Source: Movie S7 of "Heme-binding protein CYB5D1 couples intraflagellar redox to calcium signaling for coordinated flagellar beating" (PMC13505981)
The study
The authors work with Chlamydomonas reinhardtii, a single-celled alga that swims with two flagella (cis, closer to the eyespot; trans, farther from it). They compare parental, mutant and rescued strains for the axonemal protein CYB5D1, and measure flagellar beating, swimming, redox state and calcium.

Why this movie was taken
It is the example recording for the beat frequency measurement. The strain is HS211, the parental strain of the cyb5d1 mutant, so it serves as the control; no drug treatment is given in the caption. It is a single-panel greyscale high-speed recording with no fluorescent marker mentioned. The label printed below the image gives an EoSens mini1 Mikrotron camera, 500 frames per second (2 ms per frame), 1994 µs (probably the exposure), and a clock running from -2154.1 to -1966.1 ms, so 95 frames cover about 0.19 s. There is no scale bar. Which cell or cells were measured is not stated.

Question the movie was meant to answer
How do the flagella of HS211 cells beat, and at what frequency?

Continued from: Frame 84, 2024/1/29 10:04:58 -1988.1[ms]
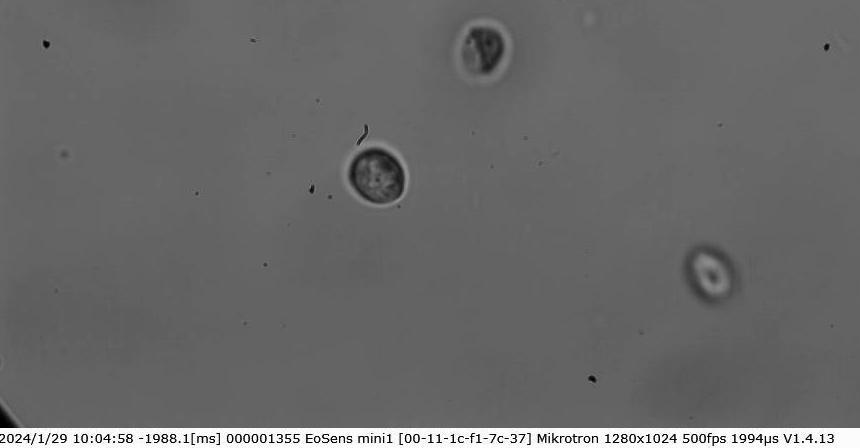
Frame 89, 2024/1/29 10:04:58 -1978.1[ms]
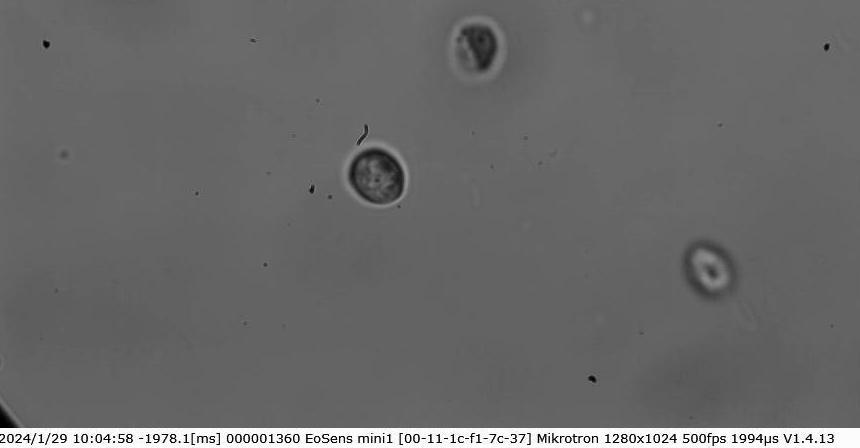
The oval cell's flagella end their eighth observed power stroke and enter another recovery stroke. The body gains only about 0.05 to 0.07 body lengths in the first 2 ms and almost stops over the next 2 ms. It then slips back about 0.12 body lengths, with the largest step in the last 2 ms. During the slip, a faint trace emerges at the anterior and extends into a narrow loop ahead of it, which fits a recovery bend travelling toward the flagellar tip. The loop now lies almost on the body's midline, so the beat plane is probably seen nearly edge-on as the cell rolls, and the second flagellum is not clearly resolved. Dynein activity has probably switched sides along the axoneme.

The forward turning point comes about 20-21 ms after the previous one, again close to 48 Hz. The body has not reversed about 18 ms after the last rear turning point, so the eighth beat remains open.

The upper cell moves about a tenth of its diameter and its chloroplast-like region turns by less than 10 degrees. The sharp cell stays still.

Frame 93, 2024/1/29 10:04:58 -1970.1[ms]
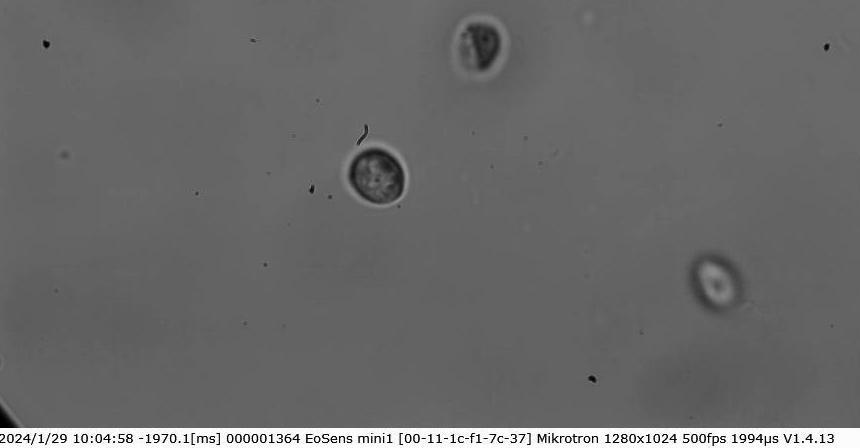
The oval cell's flagella finish their recovery stroke and begin the ninth observed power stroke, closing the eighth beat. The body slips back only about 0.03 body lengths in the first 2 ms and regains about as much in the next. It then advances roughly 0.09 and 0.14 body lengths, so thrust rises quickly after the turn. The looped flagellum straightens into a long, faint trace ahead of the anterior, which swings toward one front flank and finally shows only as a short piece close to the body. Dyneins have probably built the basal bend that sweeps this flagellum outward, taking much of it out of focus; its partner is not clearly resolved.

The rear turning point comes about 20-21 ms after the last. Eight beats in roughly 166 ms give about 48 Hz, still without a skipped beat.

The upper cell moves less than a tenth of its diameter. Its slow rotation has stopped and reversed, with the chloroplast-like region swinging back by just under 10 degrees. The sharp cell stays still.

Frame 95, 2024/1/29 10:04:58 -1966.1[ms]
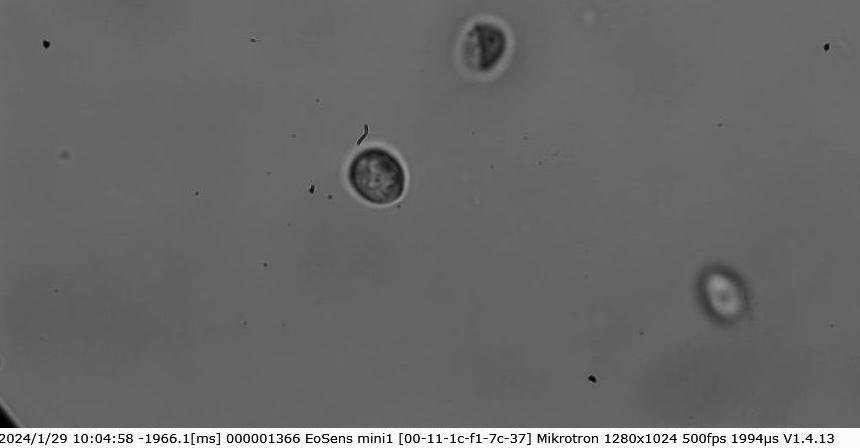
The oval cell's flagella are still in their ninth observed power stroke as the recording ends, pulling the body about 0.13 body lengths toward its anterior in one 2 ms step and about 0.08 in the next, so the drive is probably easing. The trace at the front flank draws in against the body and remains only as a faint, short piece, which fits a flagellum sweeping backward. The pull totals nearly half a body length about 10 ms after the last rear turning point, matching the seventh stroke, and no backward slip has begun.

The baseline from this cell is therefore eight complete beats at about 48 Hz, with no skipped beat. That is ordinary for the species: held cells averaged 49 ± 5 Hz in other work [PMC7014799]. Dyneins probably switch sides very regularly, with cis and trans thrust nearly balanced, although both flagella were resolved together only in the early beats. One cell cannot show strain variability or what CYB5D1 contributes.

The upper cell moves about a tenth of its diameter and its chloroplast-like region turns by about 10 degrees, so no frequency can be assigned to it. The sharp cell stays still.

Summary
Dyneins slide the axonemal microtubules, and switching between opposing sides probably turns this into alternating power and recovery strokes. The oval cell beat throughout. Looped flagella lay on either side of its anterior by -2146 ms, and the first full power stroke began at about -2142 ms. Eight complete beats then followed, with a ninth power stroke under way at -1966 ms. Each forward pull lasted about 12 ms and each backward slip about 9 ms. Because viscosity stops so small a cell almost at once, body motion followed the stroke closely. The cell travelled about three body lengths in 188 ms, a third per beat, along an almost straight path. Its axis swung by about 8 degrees during the first full power stroke and then changed by only a few degrees more.

The view of the beat also changed. Paired loops marked the first four recovery strokes, up to -2082 ms. From -2064 ms only one loop was visible, and by -1978 ms it lay almost on the body's midline, so the cell was probably rolling about its long axis.

The upper cell rocked rather than rotating steadily: by -2030 ms it had returned close to its starting position and orientation, and it then swung back until about -1978 ms. The sharp cell stayed still.

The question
Largely answered for one cell. In the oval HS211 cell, eight successive beats took about 166 ms, giving 48 Hz, and every beat lasted 20-21 ms. This is ordinary for Chlamydomonas: held cells averaged 49 ± 5 Hz in other work, with about 40% of the cycle in recovery [PMC7014799], close to the 44% seen here. Frames near -2145, -2126, -2104 and -2082 ms show both flagella looped forward at the same stage, which supports an in-phase breaststroke to within the 2 ms sampling. Later beats show only one flagellum, so their synchrony is unchecked. The frequency comes mainly from body motion; full waveforms and cis/trans identity are unresolved. One measurable cell cannot set the strain's average, and nothing here tests CYB5D1 itself.

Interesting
1. The oval cell probably rolled by up to a quarter turn in about 100 ms. One flagellar loop disappeared and the other moved from the flank to the midline, while the interior changed from a pale centre with one bright spot (-2154 ms) to a ring around a dark spot (-2000 ms). That is roughly 2 Hz, similar to the 1-2 Hz spin reported for free-swimming cells, which comes from a slightly nonplanar beat [PMC7617974]. The cell also drifted out of focus, so a tilt in depth may contribute. Moderate confidence; test by tracking the eyespot at several focal depths.

2. The upper cell's chloroplast-like region turned about 30 degrees one way in the first 18 ms, swung nearly 60 degrees the other way by about -2022 ms, and then swung back as far. Net travel was only a third of its diameter. Its flagella may be beating unequally or against a surface, or it may be swimming mostly along the viewing axis, since short traces appeared beside it at about -2094 and -2028 ms. The rocking is fairly certain, its cause is not. Image the flagella in focus.

3. The sharp cell did not swim beside active neighbours. It may be attached, quiescent or without flagella. The immobility is certain, the cause unknown. Refocus, stain flagella, and check whether gentle flow frees it.

